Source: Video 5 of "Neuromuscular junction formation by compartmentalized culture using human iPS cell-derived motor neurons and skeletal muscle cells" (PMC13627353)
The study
The authors grow motor neurons and skeletal muscle cells, both made from the human iPS cell line 454E2 (muscle by doxycycline-induced MYOD1), in a Campenot chamber. Motor neuron cell bodies sit in a central slit and muscle cells in separate side compartments; axons can grow between them along scratched tracks.

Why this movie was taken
It belongs to the functional tests of these cultures. Muscle cells are loaded with Fluo4-AM (green, brighter when intracellular calcium rises) and filmed by fluorescence time-lapse. In the protocol given for the main figure, 50 mM KCl is added to the slit at 30 s and directly to the muscle cells at 150 s. It is unsure whether this movie shows a culture with motor neurons or the control without neurons. Single panel, 180 frames; frame interval and scale are not stated.

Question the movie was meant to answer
Does calcium in the muscle cells change during the recording, and if so when and where?

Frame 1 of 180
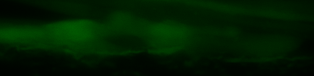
These are human skeletal muscle cells, made by driving MYOD1 in iPS cells, which elongate and can fuse into multinucleated myotubes. At rest such a cell holds its membrane strongly negative and its cytosolic calcium near 100 nM, because SERCA pumps load calcium into the sarcoplasmic reticulum. In mature muscle, depolarization moves the voltage sensor Cav1.1, which opens RyR1 and releases that store; at a working junction, acetylcholine from the motor axon supplies the depolarization. High potassium bypasses this by shifting the potassium equilibrium potential. Potassium in the slit should therefore reach muscle only through axons, if any are present, whereas potassium on the muscle tests the cells' own excitability.

At the start, the muscle looks quiet: Fluo4 is dim along an elongated, horizontally stretched cell or bundle, with no region strikingly bright. A swollen stretch and the process continuing from it are brighter than the bulge in the close-up. That difference probably reflects thickness, dye loading or focus, since single-wavelength Fluo4 cannot separate these from a higher resting calcium. The blur hides cell borders and any striations, and one frame cannot exclude slow activity. This is the baseline for later comparison.

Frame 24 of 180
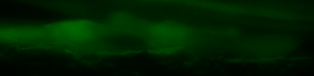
The muscle stays essentially at rest, with no cell firing a calcium transient. The one trend is a slow creep in Fluo4 of roughly 10% over 24 frames, with no sudden step. It is shared by the swollen stretch, the neighbouring bulge, the processes and even the faint light over the cell-free ground, so it is mostly not a response of one cell. RyR1 release set off by an action potential typically peaks within milliseconds and spreads along the whole fibre, which this does not resemble. The swelling also keeps its outline, so there is no visible contraction.

Continuing de-esterification of Fluo4-AM, or slowly brightening illumination, would lift the whole field in this way. A small rise in resting calcium, if leak from the sarcoplasmic reticulum or membrane entry slightly outpaces SERCA and export, could be hidden within it. If the 180 frames were taken about one per second, which is not stated, this interval would precede the slit potassium at 30 s; the drift is therefore best kept as part of the baseline.

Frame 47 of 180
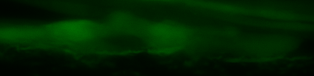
Calcium is creeping up in the slender muscle processes beside the main cells, and more faintly along the band that holds the second main swelling and the far bulge. Fluo4 in the clearest strand begins to climb around frames 26 to 30 and is more than a third brighter by frame 47. The second swelling and the far bulge gain roughly 10 to 15%, while the brightest swelling does not rise at all. No cell visibly shortens.

That selectivity argues against a field-wide change in dye or illumination. The slow ramp suggests modest entry or store release outpacing SERCA, rather than a single action-potential transient.

A brief, small jolt runs through the tissue at about frames 30 to 34 and then settles, as if fluid had been disturbed. It would fit potassium being added to the slit at 30 s if frames are about one second apart. The strands' climb starts before or with the jolt rather than clearly after it. Axonal acetylcholine release could contribute, but so could spontaneous activity or potassium leaking between compartments; this movie cannot yet separate them.

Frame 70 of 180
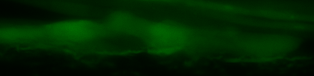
The calcium creep is now strongest in the band that joins the second main swelling to the dim far bulge. The far bulge, already rising before frame 47, gains about a quarter in Fluo4 between frames 47 and 70 and the swelling nearer to it about a sixth, with the stretch between them rising too. No front is seen crossing the band. The brightest swelling is almost unchanged.

The slender neighbours behave differently: the clearest strand crests near frame 58 and is now slipping back, so its calcium rise is brief and does not keep pace with the band's. Borders remain unresolved, so the bulge and swelling could be one cell or two.

Such a slow rise suggests a small imbalance between calcium supply and SERCA clearance, perhaps from weak depolarization or store leak. A synchronous RyR1 release driven by an action potential should jump up and then decay, and no cell does this or visibly shortens. The uneven changes, up in one cell and down in another, argue against illumination or focus. At an unconfirmed one frame per second, this falls between the two potassium additions, so axonal input is possible but unproven.

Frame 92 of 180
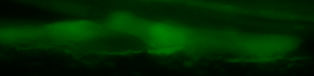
The calcium rise is now strengthening along one part of the muscle. The swelling nearest the far bulge brightens steadily in Fluo4, faster after about frame 81, and by frame 92 it is the brightest region. The far bulge, the stretch between, and the small rounded bulge between the two main swellings rise with it, so the gain fills one continuous, smooth-edged band that looks like a single elongated cell. The previously brightest swelling dims slightly, and the clearest slender neighbour has fallen most of the way back from its own earlier rise, so brighter illumination or general dye maturation cannot explain the pattern.

The shape of the band makes shared cytoplasm the simplest reading. Cells coupled by gap junctions, as in other developing muscle, or overlapping cells could look similar; the flat swelling probably belongs to another cell. Sustained entry or store release outpacing SERCA would fit the climb. No shortening is clear. At the unconfirmed one frame per second, direct potassium has not yet arrived, so spontaneous activity, axonal input and potassium leakage remain candidates.

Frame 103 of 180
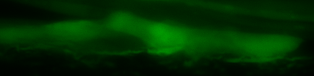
Calcium keeps climbing along the same band of muscle, and the rise has not yet levelled off. Between frames 92 and 103 Fluo4 gains about a fifth in the swelling nearest the far bulge and in the small rounded bulge, and slightly more, over a quarter, in the far bulge itself. The other main swelling and the slender neighbours stay nearly flat. The swelling's core shows the largest absolute gain, but its thickness puts more dye in the light path, so this need not mean a local release site.

The outlines, and the dark seam along the swelling's lower edge, barely change as the signal rises, so focus drift is now a weaker explanation and contraction is still not evident. Calcium supply is probably outpacing SERCA and membrane export, perhaps through sustained channel entry, store leak or store-operated entry. With no sharp front or decay, an action-potential transient remains unlikely, and the trigger is still unresolved.

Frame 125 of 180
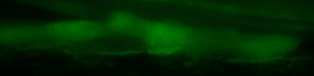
Calcium in the responding band has peaked and is now being cleared. Fluo4 in the swelling nearest the far bulge crests around frames 107 to 110, then falls smoothly to below its frame 103 level by frame 125. The far bulge crests slightly earlier and the small rounded bulge a few frames later, but all lose half their gain at nearly the same time. The other main swelling stays nearly flat. That selectivity argues against bleaching or dimmer illumination, and the shared rise and fall supports one cytoplasm or coupled cells.

The climb is therefore one slow transient. SERCA, with export across the membrane, probably now outpaces a waning supply as channels inactivate or store release ends. In other cultured myotubes, depolarization evokes a slow transient that peaks 60 to 100 s later through IP3 receptors (PMC4827232). At the unconfirmed one frame per second, this peak comes about 75 s after the jolt near frame 32, so such a signal is possible. But that slow phase follows a fast one during the stimulus, and none was seen here. Spontaneous activity, leaked potassium or axonal input could also explain it. No contraction is evident.

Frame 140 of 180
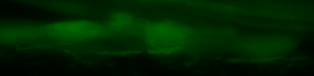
The responding muscle is still clearing calcium, and the transient is entering its slow tail. Fluo4 in the swelling nearest the far bulge falls fastest between frames 125 and about 133, then about half as fast to frame 140. The far bulge and the small rounded bulge fade with it, while the other main swelling holds nearly steady and is again the brightest region. A slowing decline is what pumps produce as calcium nears rest, because SERCA and membrane export work more slowly as their substrate runs down.

The swelling dims throughout and keeps its outline, so calcium loss fits better than a focus shift or relaxation from a contraction. The recovery also argues against membrane damage, which would probably leave calcium high. Lasting potassium leakage is somewhat less likely, although channel inactivation could end its effect. No new rise marks direct potassium, consistent with the unconfirmed one frame per second; the trigger remains unknown.

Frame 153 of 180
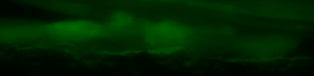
The muscle has almost finished recovering and is settling to a steady, low calcium level. Fluo4 in the swelling that carried the transient, and in the far bulge, slips only about a tenth further from frame 140 to 153 and is nearly level at the end. The other main swelling and the slender neighbours hold nearly steady, and no cell shortens. A flattening tail suggests that SERCA and membrane export are coming into balance with the resting leak. The last bit of dimming is small enough that mild bleaching could contribute.

In the final two frames the tissue jolts slightly, as it did around frames 30 to 34 and at no time between. The two disturbances lie about 120 frames apart, and the two potassium additions are 120 s apart in the protocol, so about one frame per second now looks likely, with direct potassium being delivered at this moment. No clear, widespread calcium rise has followed yet, which is unsurprising within a second or two of delivery. The quiet neither shows that these cells are unresponsive nor identifies the earlier trigger.

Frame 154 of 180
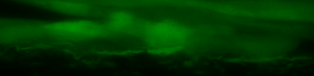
Calcium has jumped across much of the muscle within a single frame, unlike the earlier slow transient. Fluo4 rises most in the elongated neighbours on the side away from the cell-free ground; it more than doubles in one of them. It rises by about half in the swelling that carried the slow transient and in the small rounded bulge. The main swelling that stayed flat before and the far bulge also respond, but by only about a quarter to a third. No front is resolved within the frame, so many cells are triggered almost together.

This is what potassium reaching the muscle directly should do: membranes depolarize, and Cav1.1 probably opens RyR1, with some calcium entry adding to it. The jump comes within a frame or two of the tissue jolt at 152 to 153, so mixing to the cells was quick if that jolt marks the addition.

The cell-free area stays dark and the gain is uneven, so brighter illumination is unlikely. The swelling's lower edge stays put, but the neighbouring cells' outlines shift slightly; contraction, fluid disturbance or focus change could each cause that.

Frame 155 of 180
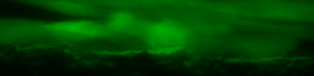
The muscle is still gaining calcium, and the response is shared by nearly all the cells in view. Fluo4 brightens again in the swelling that carried the slow transient, in the small rounded bulge, in the far bulge and in the broad dim cell beside the swelling. The elongated neighbours that jumped first are already slowing. The other main swelling keeps rising at nearly its previous pace, having started with the rest but climbing more slowly. Blurred light from overlapping cells adds to its signal.

A rise that continues into a second frame fits potassium holding the membranes depolarized while it spreads. Each cell would then keep receiving calcium through RyR1 and membrane channels faster than SERCA removes it. The differing speeds suggest that cells are depolarized, or release calcium, over a second or two at the likely frame rate.

The cell-free area remains dark, against a general illumination change. The responding swelling keeps its outline and lower edge, so its gain is not explained by movement. One slender cell end beyond it has begun to draw back, only just, so shortening there is possible but not yet clear.

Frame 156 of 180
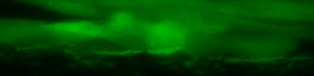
Calcium is still rising across most of the muscle for a third successive frame, but the gain is shrinking in the cells that responded first. Fluo4 in the swelling that carried the slow transient rises only about a tenth more, as do the small rounded bulge and far bulge, and the first elongated neighbour is almost level. The strongest new gain lies in the broad dim cell beside the responding swelling and in the other main swelling's tapering process. Brightening in that process reaches its far end about a second later than the swelling itself at the likely frame rate, so calcium or its trigger may be spreading along this cell.

No front travels outward from the responding swelling, which suits many membranes depolarized by the same bath potassium better than one wave crossing all cells. Cav1.1-triggered RyR1 release plus membrane entry probably supplies the calcium, but the movie cannot separate the two.

The slender cell end beyond the responding swelling is now clearly drawing in toward it, straight after its calcium rose. That is what contraction would do, although fluid flow or local detachment could pull it too. The main swellings hold their place.

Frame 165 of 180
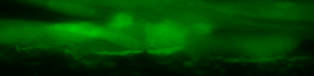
The muscle has passed its calcium peak and removal is starting to win, but not at the same pace everywhere. Fluo4 crests around frames 157 to 158 in the swelling that carried the slow transient and in the small rounded bulge, then falls by more than a tenth by frame 165. The far bulge crests a little later, near 160, and stays below the brightness it reached in the slow transient. The other main swelling keeps rising, more and more slowly, right up to frame 165, while the far part of its tapering process crests near 160. A partial fall suggests that Cav1.1 and RyR1 are inactivating or stores are running down while SERCA works. Lasting depolarization probably keeps calcium above rest.

The slender cell end beside the responding swelling completes most of its inward move by about frame 160 and becomes a compact, brighter knob. Its retreat is fastest just after calcium rises and then slows, which suits a contraction, and a thickening end would concentrate dye. Because the main swellings hold their place, whole-field drift is unlikely, though local detachment or fluid displacement could mimic shortening.

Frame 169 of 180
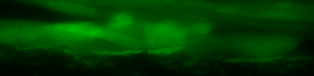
The muscle is clearing calcium, and the dimmer elongated cells beside the responding swelling are recovering fastest. The broad dim cell there loses more than a quarter of its Fluo4 signal from frame 165 to 169. The responding swelling, the far bulge and the small rounded bulge each fall steadily by about a tenth. The other main swelling stays at its plateau until about frame 168 and then just begins to turn down. Thickness and overlapping light could slow its apparent loss, and Fluo4 near saturation could too, so its plateau need not mean weaker SERCA.

The decline has no moving front and is uneven, which suits each cell balancing its own supply and removal better than bleaching or a general illumination loss. If potassium is still high, membranes should remain depolarized; the fall would then reflect Cav1.1 and RyR1 inactivation or store depletion rather than repolarization, though dilution of the potassium could also contribute.

The slender end that drew in stays compact while dimming slightly. It has not relengthened, so lasting contracture, or detachment, remains possible, and no new shortening is evident.

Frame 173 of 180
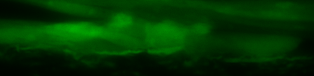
The muscle keeps clearing calcium, with most cells now falling at a similar proportional rate. From frame 169 to 173 the responding swelling and the far bulge each lose a little over a tenth of their Fluo4 signal, and the small rounded bulge and slender neighbours about as much. The broad dim cell beside the swelling still falls fastest. The other main swelling has left its plateau but loses only about half as much as these and stays the brightest. Some of the responding swelling's loss may be reduced blurred light from cells above and below it, so its own calcium could be falling more slowly than it looks.

SERCA and membrane export are probably working against shrinking supply, as channels inactivate or stores run down. The gradual, still uneven fall argues against bleaching alone. If potassium remains high, continued entry could hold the swellings above rest.

The swelling's lower edge and outline stay fixed, so focus drift is unlikely to explain the dimming. The drawn-in slender end remains compact, with no visible relengthening, leaving contracture and detachment unresolved.

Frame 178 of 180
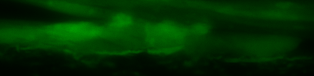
The last muscle region to respond is now plainly losing calcium too, so recovery from the potassium response is shared by all the main cells in view. Fluo4 in the other main swelling falls by nearly a tenth from frame 173 to 178, and its tapering process fades about twice as fast; the small rounded bulge dims by about a tenth. The responding swelling and far bulge continue their steady decline, which is still proportionally faster than that swelling's.

This swelling rose slowly and held its plateau longest, so its delayed fall fits each cell running its own balance of supply and removal. Channel inactivation or store depletion probably lets SERCA and membrane export gain ground, with the thin process perhaps clearing faster because it has more membrane per volume. Now that everything dims together, some bleaching is harder to exclude.

Outlines stay fixed and the drawn-in end does not relengthen. The abrupt response supports calcium signalling coupled to depolarization, but does not show that the muscle fires action potentials; the earlier slow transient remains unproven as neural input.

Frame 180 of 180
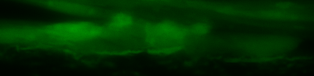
The muscle is still steadily clearing calcium when the recording ends, with no new response. In the last two frames Fluo4 dims by about 3 to 5% in both main swellings and the far bulge, and by more in the tapering process of the last-responding swelling. Supply through still-depolarized membranes probably falls short of SERCA and membrane export, but full recovery is not seen. The cells' outlines hold, with no relaxation of the drawn-in end and no new shortening.

The clearest calcium changes were two: a slow transient confined to one band of muscle, peaking around frames 107 to 110, and an abrupt, widespread rise beginning at frame 154. A weaker, earlier rise and fall passed through the slender neighbours, cresting near frame 58. The abrupt rise fits direct potassium at about one frame per second, although that timing is inferred. The slow transient, long after slit potassium on that timing, could be spontaneous, a late depolarization signal or neural; a nerve-free control or receptor block would be needed to decide.

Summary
Muscle cells keep resting calcium low by pumping it into the sarcoplasmic reticulum with SERCA and exporting it. Depolarization raises calcium through Cav1.1-triggered RyR1 release and membrane entry. Fluo4 reports the balance, although thickness, overlap and dye loading also affect its brightness.

The first 24 frames show only a field-wide creep of about 10%. Slender neighbours then rose from about frames 26–30, crested near frame 58 and fell back. From about frame 30, calcium climbed slowly along one continuous band: the small rounded bulge, one main swelling and the far bulge. It accelerated after about frame 81, peaked around frames 107–110 and was largely cleared by 140–153, while the other main swelling stayed nearly flat.

At frame 154 calcium jumped across many cells. The elongated neighbours led, and the swelling that carried the slow transient crested around 157–158. The other main swelling rose more slowly, until about 167. By frame 180 the first swelling and the far bulge had lost about 80% of this gain, the other swelling less than 40%. One slender cell end drew in from about frames 155–156; no main swelling visibly shortened.

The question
Yes: muscle calcium changes clearly. The slow, local change runs from about frame 30 to 150 and is strongest from 81 to 133 (compare frames 1, 92, 108 and 153). The abrupt, widespread one begins at frame 154 and decays only partly by 180 (compare 153, 158 and 180).

The cause is only partly answered. Small tissue jolts at frames 30–34 and 152–154 lie about 120 frames apart, matching the 120 s between potassium additions, and they recur at the same frames in companion Movie S6. This supports about one frame per second. The abrupt change then fits direct potassium. Nothing abrupt follows slit potassium; the slow transient peaks about 75 s after the first jolt. The movie therefore does not demonstrate neural transmission, nor whether neurons are present.

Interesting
First, the slow transient fills one smooth-edged band, with peaks within about seven frames of each other, so it may be a single cell or a coupled group. I am confident of the shared timing, less so of the connection. Depolarized myotubes elsewhere make slow IP3-linked signals peaking 60–100 s later (PMC4827232), but these follow a fast phase that was not seen here. Membrane labelling, IP3-receptor and gap-junction block, curare and nerve-free cultures would separate the options.

Second, the far bulge brightened less with the abrupt stimulus than in the slow transient. Partly depleted stores, weaker potassium delivery or a separate cell could explain it. Confidence is low; repeat potassium pulses with store-calcium measurement would test it.

Third, the swelling that skipped the slow transient responded more slowly to the abrupt stimulus, with brightening reaching the end of its tapering process about a second after the swelling, and it held calcium longer. It may differ in channel content or SERCA activity, though overlapping light, delivery and dye saturation could contribute. Confidence is moderate to low. Rapid, uniform perfusion with a ratiometric indicator would help.

Fourth, the slender end began drawing in within about two frames of its calcium rise, moved mostly by frame 160 and did not relengthen. This could be local contracture, or detachment or fluid displacement. Confidence is moderate that it moved, low about why; myosin inhibition, sarcomere staining and an osmotically matched sodium control could distinguish these.

